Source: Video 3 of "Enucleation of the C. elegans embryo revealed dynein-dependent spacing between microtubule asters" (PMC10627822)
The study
The authors use a genetic method to make C. elegans embryos that have centrosomes but no chromosomes or nuclei, and track centrosomes in 3D to study how they are positioned relative to one another. They compare these with embryos that have nuclei and with gene knockdowns.

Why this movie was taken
It is the control, an untreated embryo with normal nuclei (strain CAL0181), filmed during the two-cell stage, for comparison with the enucleated and knockdown embryos. Three markers share one GFP channel, shown in grey: γ-tubulin (centrosomes), histone H2B (chromosomes/nuclei; also polar bodies) and a PH domain (cell membranes). Single panel; each frame is a maximum projection of a z-stack with 0.5 µm steps. One frame per minute; the printed clock runs from 00:00 to 00:22 (hours:minutes). Time 0 is when two separate sister centrosomes were first detected. Yellow arrows in the first five frames mark one representative sister pair. Scale bar 10 µm.

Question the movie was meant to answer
In a normal embryo, how do the positions of sister centrosomes, and the distance between them, change during the two-cell stage?

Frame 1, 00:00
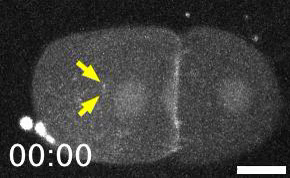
This is a two-cell *C. elegans* embryo: the larger anterior cell, AB, meets the smaller posterior germline-lineage cell, P1, along a membrane marked by the PH domain. The intensely H2B-positive bodies outside AB's anterior end are polar bodies, chromatin discarded in meiosis.

Each daughter inherits one spindle-pole centrosome from the first division, whose two centrioles part and become sister centrosomes. From other work, dynein anchored on the nuclear envelope through SUN-1/ZYG-12 holds centrosomes to the nucleus and helps move them around it, while cortical dynein pulls on their astral microtubules. The sisters end up on opposite sides of the nucleus, ready to form spindle poles. This control provides the normal course of separation, against which embryos lacking nuclei can show how much spacing depends on the nucleus.

Both cells are now in interphase: H2B is diffuse in one round nucleus per cell, with no condensed chromosomes. In AB, the arrowed sisters lie about 2 µm off the anterior side of the nucleus, facing away from P1, where a spindle pole of the previous division would have left them. Only one γ-tubulin focus stands clear of the cytoplasmic background in this projection, so the sisters are either too close to separate here or one is still too dim. They probably carry little pericentriolar material yet. No pair can be made out in P1.

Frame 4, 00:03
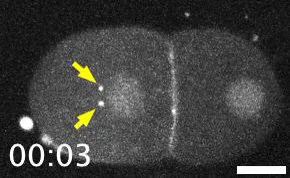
AB's sister centrosomes are maturing and beginning to move apart. γ-tubulin rises at both from barely detectable to two bright foci, probably as each gathers pericentriolar material and gains microtubule-nucleating capacity. Over the same minutes their projected spacing grows from about 2 µm at 00:01, when both are first clear, to just over 3 µm, roughly 0.6 µm per minute.

The sisters separate across AB's long axis, in front of the anterior face of its nucleus, and still stand about 1 µm off its H2B-marked edge. This first step therefore need not be movement along the nuclear surface. Nuclear-envelope dynein could act through microtubules that bridge the gap, or cortical pulling on the asters could contribute; this control alone cannot separate the two.

Both cells remain in interphase, with diffuse H2B. P1's nucleus has enlarged and brightened, consistent with continuing nuclear import, and has moved about 2 µm posteriorly, away from AB, perhaps drawn by microtubules of a centrosome too dim to see. No centrosome pair is yet distinguishable in P1.

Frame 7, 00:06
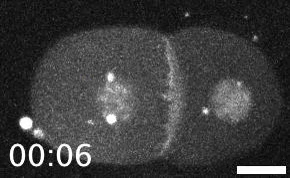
AB's sister centrosomes now move to opposite sides of the nucleus, much faster than before. Their projected spacing grows from just over 3 µm to about 5 µm at 00:04, barely changes at 00:05, then reaches about 8.5 µm. The pause may be partly movement in depth, which projection hides. The centrosomes leave the anterior face and flank the nucleus while the nucleus itself shifts roughly 2 µm toward AB's centre. This fits nuclear-envelope dynein coupling the two, with cortical pulling still possible. γ-tubulin keeps rising, more at one sister, though depth could exaggerate the difference.

AB's H2B turns granular from 00:05, suggesting that chromosome condensation and prophase are beginning.

P1 follows later: one γ-tubulin focus appears beside its nucleus at 00:04, and by 00:06 two lie on roughly opposite sides, nearly 9 µm apart. Its nucleus, still smoothly labelled, has moved about 3 µm toward AB. The shared membrane now bows into P1, perhaps because of a difference in cortical tension or pressure.

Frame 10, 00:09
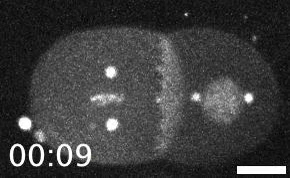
AB has passed from prophase into metaphase in about three minutes. Condensing chromosomes are clearer at 00:07, and by 00:08 the diffuse nuclear H2B is gone, consistent with nuclear envelope breakdown around then. By 00:09 they form a plate midway between the centrosomes, presumably aligned by kinetochore microtubules. Projected spacing rises from about 8.5 to 9 µm, jumps to nearly 12 µm at 00:08, then falls to about 10.7 µm. Cortical pulling probably spreads the poles as nuclear tethering ends; kinetochore attachment may then draw them inward, though tilt could contribute. The sisters now have similar γ-tubulin, so their earlier inequality was largely temporary or depth-related.

P1 remains before breakdown, its H2B smooth. Its centrosomes reach about 11 µm apart by 00:07 while their axis turns about 30° toward the anterior–posterior axis; by 00:08 the roughly 40° turn is complete and the spacing then holds. The nucleus moves about 2 µm toward AB. From other work, cortical dynein drives this rotation, orienting P1's asymmetric division.

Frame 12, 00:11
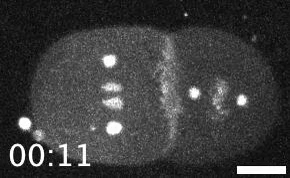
AB has entered anaphase. Its H2B plate is still single at 00:10, but by 00:11 it has split into two sets of sister chromatids about 3 µm apart, presumably after separase cleaves the cohesin joining them. The centrosomes stay about 11 µm apart until 00:10, then spread to nearly 14 µm within a minute, the fastest separation since AB's nuclear envelope broke down. Each chromatid set remains about 5 µm from its pole, so spindle elongation (anaphase B) accounts for nearly all the segregation so far. Cortical dynein pulling on astral microtubules probably drives it, with midzone microtubules possibly contributing. No furrow is visible yet.

P1's H2B condenses into distinct clumps at 00:10. By 00:11 the round nucleus has gone and chromosomes form a ragged band between the poles, indicating envelope breakdown and prometaphase, two to three minutes behind AB. P1's centrosomes draw in from about 11 to 10 µm without AB's outward jump, perhaps reflecting weaker net pulling or early kinetochore attachment, although one-minute sampling could miss a brief excursion.

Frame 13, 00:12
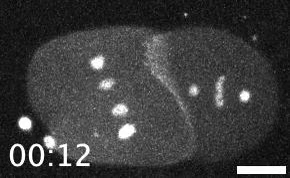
AB is in mid-anaphase, and its spindle is tilting as it lengthens. The poles spread from nearly 14 to about 15 µm apart while the chromatid sets separate from about 3 to 6 µm. Pole-to-chromatid distances shorten by about 0.5 µm each, which could be poleward movement, tilt or a change in chromatin shape.

The spindle axis swings about 20°, one pole moving anteriorly and the other toward P1. AB's boundary moves with it: the shared membrane slants, AB bulges into P1 beside the P1-ward pole, and a gap opens at AB's edge where the inner polar body shifts about 2.5 µm. The whole cell is thus skewing. In AB, other work attributes this skew to chiral counter-rotating flows of the actomyosin cortex: altering RhoA signalling changes the rate of skew without changing peak spindle elongation rate (PMC7394549). The skew helps set the dorsal–ventral axis. Actomyosin is not labelled here. No furrow is visible yet.

The P1-ward pole's γ-tubulin is now drawn out across the spindle, as expected if astral microtubules pull on it; in one-cell embryos, removing microtubules lets the elongating scaffold round up again (PMC5829501).

P1 reaches metaphase, three minutes after AB: its ragged chromosomes have aligned into a narrow plate midway between centrosomes about 10.5 µm apart, consistent with balanced kinetochore forces.

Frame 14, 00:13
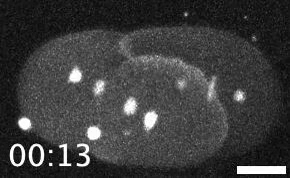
AB's skew accelerates as anaphase B continues. Its poles spread from about 15 to nearly 18 µm and the chromatid sets from about 6 to 7.5 µm, while pole-to-chromatid distances stay near 5 µm, so elongation accounts for all this segregation. The spindle swings another 35° or so toward the anterior–posterior axis, while AB extends along P1's flank and P1 reaches over AB.

The inner polar body, probably attached to AB's surface, shifts about 9 µm toward AB's equator while the outer one stays put. A small bright speck on the same half of AB moves about 6 µm the same way. Both travel posteriorly along the half that holds the P1-ward pole, suggesting cortical flow or whole-cell rotation; counter-rotating flow of the two AB halves is known from other work (PMC7394549), but nothing here marks the opposite half.

A sharp kink in the shared membrane near that equator may be the first furrow. The P1-ward γ-tubulin mass remains elongated across the spindle.

P1's poles spread from about 10.5 to 12 µm around a still-single plate, possibly heralding anaphase, though tilt could contribute; AB overlaps its spindle only in projection.

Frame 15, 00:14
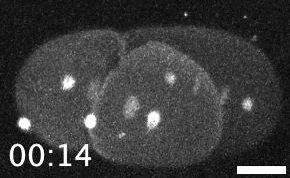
AB is now dividing into ABa and ABp. A PH-marked boundary runs from the earlier kink, supporting that as a furrow site, around a rounded ABp, although projection cannot show whether ingression is complete. The boundary looks nearer the anterior chromatin than midway, probably because the daughters overlap in depth. The inner polar body lies on it, having moved about 2.5 µm inward, perhaps carried by the furrow. AB's poles slow to about 19 µm apart and its chromatid sets to about 8.5 µm, while H2B dims and broadens, indicating telophase decondensation. The γ-tubulin masses become uneven, possibly as pericentriolar material begins to disassemble.

P1 enters anaphase, three minutes after AB. Its plate splits into sets about 6 µm apart while its poles jump from about 12 to 16.5 µm, faster than AB's first anaphase step. Elongation supplies most of the segregation, probably through cortical dynein; shortened pole-to-chromatid distances suggest a smaller poleward contribution, though tilt could mimic this.

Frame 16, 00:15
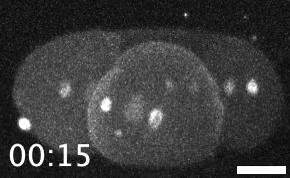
AB is in late telophase, exiting mitosis as ABa and ABp round apart. Its spindle has nearly stopped elongating, with poles about 19 µm apart and their axis turning only slightly. ABp's H2B spreads into a larger, fainter patch as chromatin decondenses and probably re-forms a nucleus; ABa's can no longer be distinguished. ABa's γ-tubulin dims sharply, while ABp's becomes a hollow, elongated shell. This supports pericentriolar material disassembly, with astral pulling perhaps stretching the scaffold. PH outlines a rounder ABp, although projection still cannot prove that cytokinesis is complete. The inner polar body moves about 4.5 µm, leaving the apparent boundary to overlie ABp, so cortical movement seems likelier than simple carriage by a furrow.

P1 continues anaphase: chromatid sets move from about 6 to 7.5 µm apart while poles reach only about 17 µm, suggesting a larger poleward contribution. Its spindle swings nearly 20° into line with the anterior–posterior axis. Its anterior pole dims where ABp overlaps it, so depth may cause the inequality. No P1 furrow is visible.

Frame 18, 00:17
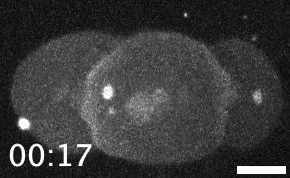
Both lineages are leaving mitosis and dismantling their spindle poles, AB's daughters first. By 00:16 ABa's γ-tubulin is fading and ABp's shell has thinned to a ragged ring; by 00:17 neither is distinct, while ABp's H2B patch has widened from about 4 to 6 µm. This fits pericentriolar material dispersing as a re-formed nucleus swells by import. The AB poles stay roughly 19–20 µm apart while visible.

P1 finishes anaphase at 00:16, with poles near 18.5 µm and chromatid sets near 9 µm apart. A notch then appears in the embryo's outline between the sets, with a PH-marked boundary marking off a smaller posterior lobe. This is probably the furrow separating EMS from P2, though overlap with ABp hides whether it is complete. By 00:17 P2's γ-tubulin has dimmed and chromatin is barely visible, consistent with telophase. A faint patch beside ABp's nucleus could be EMS's pole or ABp's remnant. No new sister centrosomes are resolvable.

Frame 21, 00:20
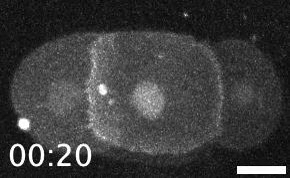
The embryo has left mitosis, and its daughters are rebuilding interphase nuclei. ABp's H2B patch rounds up by 00:18, then brightens and grows to about 6.5–8 µm across by 00:20, as expected if a sealed envelope is importing histone. ABa's nucleus becomes visible as a fainter disc from 00:19, probably dimmer because it lies deeper. P2's chromatin stays a faint patch that moves about 2 µm posteriorly and becomes a small disc by 00:20; EMS's nucleus is not distinguishable, perhaps hidden beneath ABp.

P2's γ-tubulin turns ragged at 00:18, draws into a thin streak across the former spindle axis at 00:19 and is gone by 00:20, about three minutes after AB's poles. This repeats AB's sequence, supporting pulling on a weakening scaffold; in ABp, other work finds that cortical forces rupture the remaining outer pericentriolar material (PMC6684319). The faint patch beside ABp's nucleus also disperses. A small speck about 5 µm from that nucleus at 00:19–00:20 could be a pole remnant or a centrosome, of ABp or of EMS beneath it, but no sister pair is resolvable.

The PH-marked ABa–ABp contact straightens and the notch between them closes, probably as cortical tension relaxes and adhesion spreads. The inner polar body is almost still until 00:19, then drifts nearly 2 µm back toward that contact by 00:20, so the cells' surfaces are still shifting.

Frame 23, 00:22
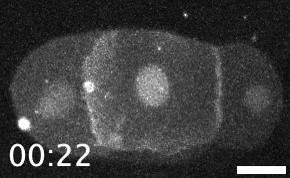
The embryo is settling into four-cell interphase, and the AB daughters may be starting the next centrosome cycle. ABp's speck sharpens by 00:22 into a compact γ-tubulin-like focus about 3.5 µm from the nucleus, so it is likelier a centrosome than a pole remnant, although EMS lies beneath ABp and could own it; a second, weaker bright point overlies the nucleus. In ABa, one focus appears at 00:21, and by 00:22 two lie near its nucleus, about 6.5 µm apart. These may be new sisters that separated while too faint to resolve, but pairing needs later frames.

H2B brightens in ABa's and P2's nuclei, consistent with continued import. ABp's nucleus shifts about 3 µm toward its speck and P2's nearly 3 µm posteriorly, perhaps through microtubule pulling. EMS's remains indistinguishable.

The PH-marked boundary in front of P2 straightens as the cells press together. The inner polar body continues its drift, moving about 3 µm onto the ABa–ABp contact, mostly by 00:21, so surface movement continues after division.

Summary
Each cell separates its sister centrosomes around the nucleus, turns them into spindle poles, then dismantles them as the nuclei re-form. Nuclear-envelope and cortical dynein probably supply much of the force, but neither was visible here. AB's sisters were first resolved at 00:01, about 1 µm or more off the nucleus, gained γ-tubulin and flanked it by 00:06. H2B indicated envelope breakdown near 00:08, metaphase at 00:09 and anaphase at 00:11. The spindle then lengthened and tilted as the cell skewed, and ABa and ABp were being partitioned by 00:14.

P1 passed breakdown (00:11), metaphase (00:12) and anaphase (00:14) about three minutes after AB. Its centrosomes were not so delayed: they flanked the nucleus by 00:06, as AB's did, while its H2B was still smooth, and lay on the anterior–posterior axis by 00:08. A probable furrow between EMS and P2 followed at 00:16. γ-tubulin dispersed from AB's poles by 00:17 and P2's by 00:20. By 00:22 H2B filled the nuclei of ABa, ABp and P2, and small foci suggested the next centrosome cycle. EMS's nucleus was never distinguished.

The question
AB's sisters start together in front of the nucleus's anterior side and move to opposite sides of it. Projected spacing grows from about 2 µm (00:01) to 3 (00:03) and 8.5 (00:06), peaks near 12 at breakdown (00:08), settles near 11 (00:09–00:10), then reaches nearly 18 (00:13) and 19–20 (00:14–00:16). P1's grows to 11 µm by 00:07 while its axis turns, stays near 11 until 00:10, dips to 10 at breakdown (00:11), then grows to 18.5 (00:16).

The movie answers the descriptive question clearly for AB, but only partly for P1, whose initial separation was not resolved. Projection makes these distances minimum estimates. One control embryo cannot show that the nucleus sets the spacing or which forces act.

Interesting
1. γ-tubulin masses elongate across the spindle, hollow and fade, first in AB's daughters (00:12–00:17), then in P2 (00:18–00:20). The sequence is fairly certain. Other work shows that phosphatase weakens the scaffold and cortical pulling ruptures it (PMC5829501, PMC6684319), which fits but is not tested here. Test whether timing follows each cell's own mitotic exit by imaging γ-tubulin with SPD-5 in AB and P1 while cutting astral microtubules.

2. The inner polar body moves about 9 µm between 00:12 and 00:13, with a nearby speck moving the same way, while the outer one stays put, so embryo drift is unlikely. Another control embryo (Video 1) shows a similar rapid shift. It may report the chiral cortical flow that other work links to AB skew through RhoA signalling (PMC7394549), or whole-cell rotation. The movement is certain; its meaning is tentative. Test by tracking cortical myosin and surface beads on both AB halves in 3D.

3. AB's poles jump outward around envelope breakdown, but P1's do not; P1's draw in, then make the larger first anaphase step (about 4.5 versus 3 µm). In the Video 1 control P1 also draws in and then makes the larger step, but AB's peak is smaller. The cells may time cortical pulling differently. Confidence is low to moderate, given two embryos, projection and one-minute sampling. Test with faster 3D tracking in many embryos and spindle cutting at each stage.

